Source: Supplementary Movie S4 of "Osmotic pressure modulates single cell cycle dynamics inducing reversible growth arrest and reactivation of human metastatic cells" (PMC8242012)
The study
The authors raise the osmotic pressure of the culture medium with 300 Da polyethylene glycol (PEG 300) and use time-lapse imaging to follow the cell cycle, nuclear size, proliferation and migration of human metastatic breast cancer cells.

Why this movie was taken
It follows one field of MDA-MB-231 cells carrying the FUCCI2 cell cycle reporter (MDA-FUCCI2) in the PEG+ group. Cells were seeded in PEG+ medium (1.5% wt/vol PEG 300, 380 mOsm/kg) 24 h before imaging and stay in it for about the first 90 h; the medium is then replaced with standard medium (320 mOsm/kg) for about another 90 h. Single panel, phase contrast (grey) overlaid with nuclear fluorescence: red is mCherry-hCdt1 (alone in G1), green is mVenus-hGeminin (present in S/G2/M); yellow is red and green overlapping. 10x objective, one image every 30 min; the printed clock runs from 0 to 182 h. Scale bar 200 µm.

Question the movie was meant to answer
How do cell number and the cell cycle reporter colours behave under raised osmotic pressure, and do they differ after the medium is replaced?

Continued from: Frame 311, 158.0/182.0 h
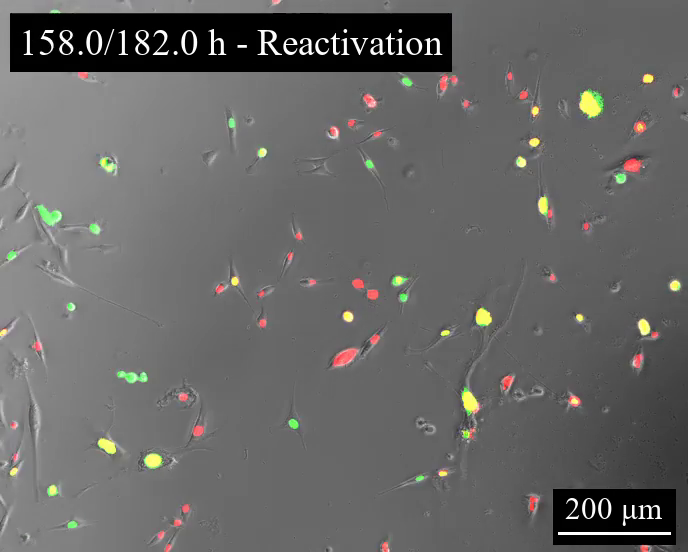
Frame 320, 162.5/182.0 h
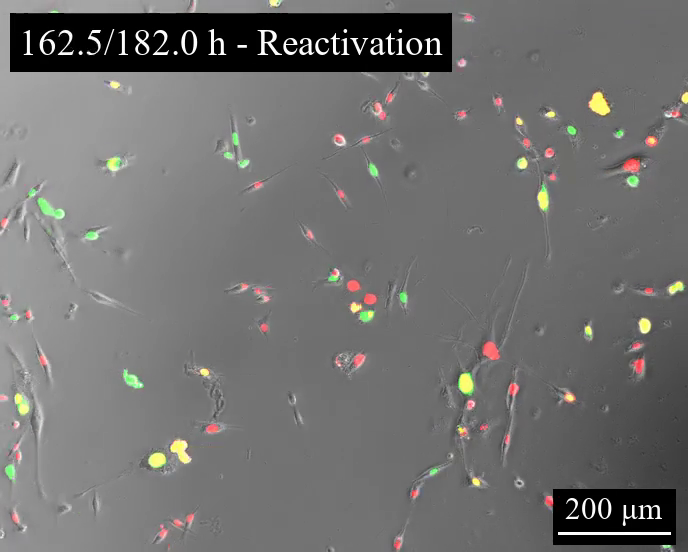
Two outcomes of S/G2 now run side by side: ordinary mitosis and geminin loss without division. Right of centre, a large double-positive cell, a daughter of the lower-right two-nucleus cell, keeps its long processes and turns hCdt1-only between 160 and 162 h. One lobed nucleus remains, with no rounding or split, consistent with APC/C activation without mitosis and return to G1 with replicated DNA. This strengthens the case for endoreplication.

By contrast, a lower-central geminin-only cell rounds by 161 h and leaves two unlabelled daughters by 162–162.5 h. At lower left, a big double-positive cell is spherical by 160 h, then three-lobed at 162.5 h with geminin retained; this could be multipolar division or blebbing.

At upper right, a double-positive cell clears hCdt1 by 162 h, as S-phase degradation would produce. The slipped cell there spreads and contracts again, favouring contraction over hCdt1 loss as the cause of its earlier shrinkage. A large central hCdt1 cell contracts by 159.5 h, briefly giving signal in both channels, and is a granular remnant by 161.5 h, so it died; the smaller hCdt1 cell beside it survives.

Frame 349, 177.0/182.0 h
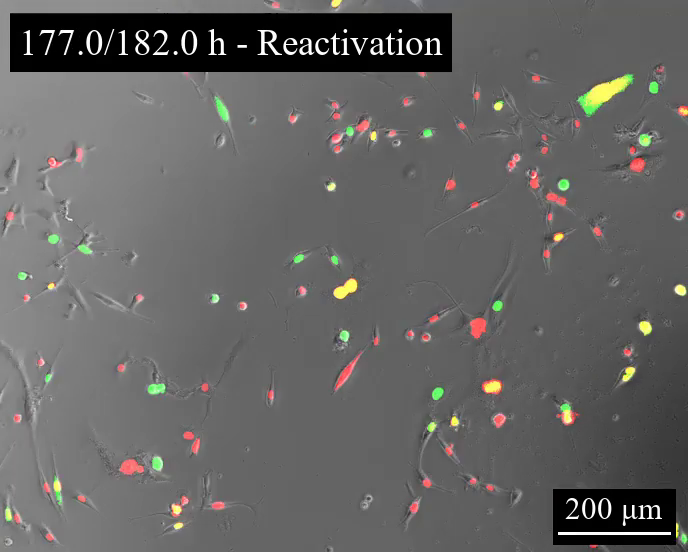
The large, probably polyploid cells now take different routes through the cycle while the wider population grows to about a hundred labelled nuclei, part of that by migration. In the centre, the two daughters of the pooled-genome sphere gain geminin within 30 min of each other, at 172.5 and 173 h, about 17 h after division, as sisters with matched G1 lengths would.

At lower left, the three-lobed cell yields three hCdt1-only bodies by 165 h that crawl apart by about 170 h, favouring multipolar division over blebbing. Its large neighbour loses geminin between about 173 and 175.5 h and spreads around one lobed nucleus, consistent with mitotic bypass or slippage. An upper-right double-positive spindle rounds at 167 h and leaves three hCdt1 nuclei by 169–170 h, probably a tripolar division, although crowding obscures parentage.

Others stall: the slipped upper-right cell remains hCdt1-only at about 68 h, while a bulky double-positive cell above it stays compact until 175.5 h, then spreads undivided. In the centre, the surviving neighbour of the dead cell stretches into a long hCdt1 spindle beside the granular remains.

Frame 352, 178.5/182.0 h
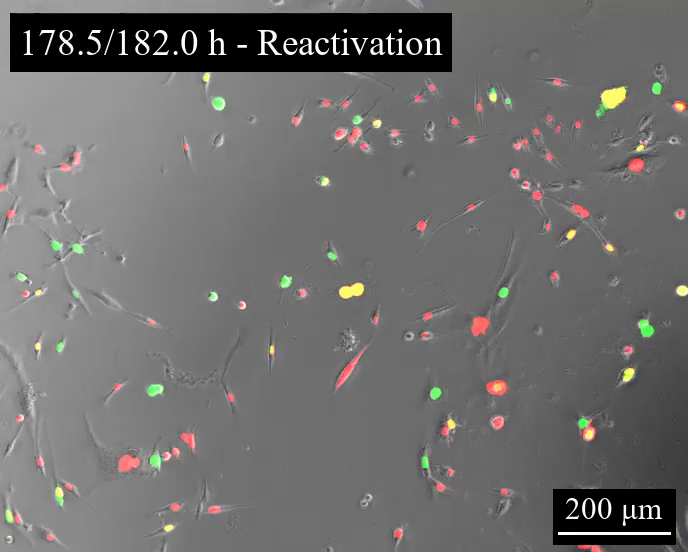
Geminin-positive cells are leaving mitosis in several places while others enter S phase. At upper right, a rounded geminin-only cell loses the reporter by 177.5 h; two dark daughters separate and spread by 178.5 h. An upper-central cell rounds by 177.5 h and becomes two unlabelled bodies by 178.5 h. Both fit APC/C-driven geminin destruction. A geminin-only spindle at upper left becomes a sphere, probably entering mitosis, whereas a central sphere fades over a granular mass, leaving division or death unresolved.

At least two hCdt1-only spindles, one near the centre and one at upper right, gain geminin, while dark spindles at left and upper right do so without visible hCdt1. This again supports lineage differences in reporter expression. A rounded right-side cell progressively clears hCdt1 while retaining geminin, as Skp2-type degradation would produce.

The bulky upper-right double-positive cell contracts again, perhaps rounding for mitosis, though it has contracted before without dividing. The slipped cell stays hCdt1-only, and the pooled-genome sisters remain double-positive.

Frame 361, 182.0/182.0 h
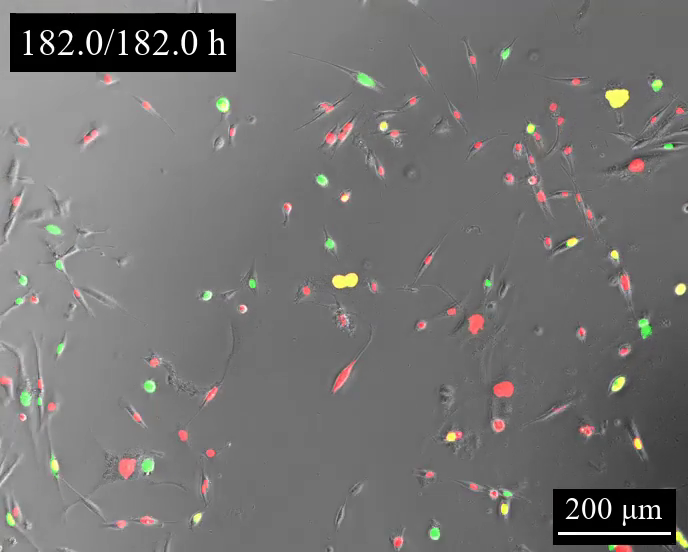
The population ends the movie still cycling asynchronously, with a little over a third of about 105 labelled nuclei carrying geminin. A geminin-only cell beside the upper-central cluster is spherical by 179 h and by 180.5 h has lost geminin, leaving unlabelled material that elongates, probably early-G1 daughters. Just above the pooled-genome sisters, a fast-crawling hCdt1-only cell gains geminin around 182 h, entering S phase. Nearby, a rounded double-positive cell clears hCdt1 over the last hours, consistent with Skp2-type degradation.

The large cells still uncouple reporter cycling from division. Right of centre, one loses its remaining geminin after 178.5 h and keeps a bilobed hCdt1 nucleus, probably after mitotic bypass or failed separation. The bulky upper-right cell becomes three-lobed but keeps both reporters undivided, and the slipped cell has now held hCdt1 alone for about 73 h.

Proliferation thus occurred in both media. S/G2 cells became more frequent after the exchange, but without a parallel PEG control, time in culture and crowding could contribute.

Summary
MDA-MB-231 cells crawl and divide asynchronously while timed proteolysis drives FUCCI2: hCdt1 builds up in G1, geminin rises from S phase, and APC/C destroys geminin around mitotic exit. In 380 mOsm/kg medium, labelled nuclei rose from about 19 at 0 h to 38 at 58 h and 46 at 83 h, through traceable S-phase entries and divisions plus some migration. Meanwhile the geminin-bearing share fell from about 0.6–0.7 in the first 40 h to about 0.3 by 90 h, so cells gathered in G1. The medium change around 92 h probably swept off weakly attached cells, cutting labelled nuclei from 54 to 44. Over the next 20 h number stayed flat while hCdt1-only cells moved into S/G2, with the geminin share peaking near 0.65 at 113.5 h. Divisions followed, reaching 62 nuclei by 136 h. A second S/G2 rise (0.6 near 155 h) preceded clustered divisions at 156–158 h. About 105 labelled nuclei remained at 182 h, just over a third with geminin. In both phases some cells lost geminin without dividing. Large, lobed or paired nuclei became conspicuous late, and several of these cells re-entered the cycle.

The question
The movie answers this in part. Cells cycle at both osmolalities, so PEG imposes no complete arrest, but the reporter balance differs: G1 accumulates progressively under PEG (0 to 90.5 h), then empties into S/G2 within about 20 h of exchange (90.5 versus 113.5 h), as release of a G1 delay would produce. Growth changes less clearly. Labelled nuclei increased about 2.5-fold in each phase (0–83 h and 92.5–182 h), with little net growth from 78 to 118 h. In the study's companion fields, nuclei increased about 3.8-fold in 84 h at 320 mOsm/kg but only about 1.5- to 1.8-fold at 460, so slowing by raised osmolality is plausible. There, however, the geminin share also recovered somewhat (from about 0.35 to 0.47) without release. Migration, detachment, crowding and the lack of a field kept in 380 mOsm/kg mean that release by exchange is supported, not proved.

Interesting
Cells with enlarged or multiple nuclei keep cycling. The lower-right two-nucleus cell and the central pooled-genome cell both produced large daughters that regained geminin, at least two other large cells probably divided three ways, and one slipped cell held hCdt1 alone for about 73 h. This suggests whole-genome doubling with variable G1 arrest. I am fairly confident of the cycling, but not of ploidy or a PEG link. Histone-labelled lineage tracking, DNA-content measurement and parallel controls would test it.

Reporter patterns seem to follow lineages. Left-side cells repeatedly went from dark to geminin-positive, while other cells carried hCdt1 into mitosis. Heritable expression differences are likely, though saturation or channel bleed-through could inflate overlap. Subcloning, single-channel intensities and EdU or PCNA would test this.

Some sisters entered S phase nearly together (16.5 and 173 h), perhaps because they inherited similar regulators such as cyclin D or p21. Other pairs diverged, so confidence is moderate. Comparing sister and unrelated-cell G1 lengths would test it.

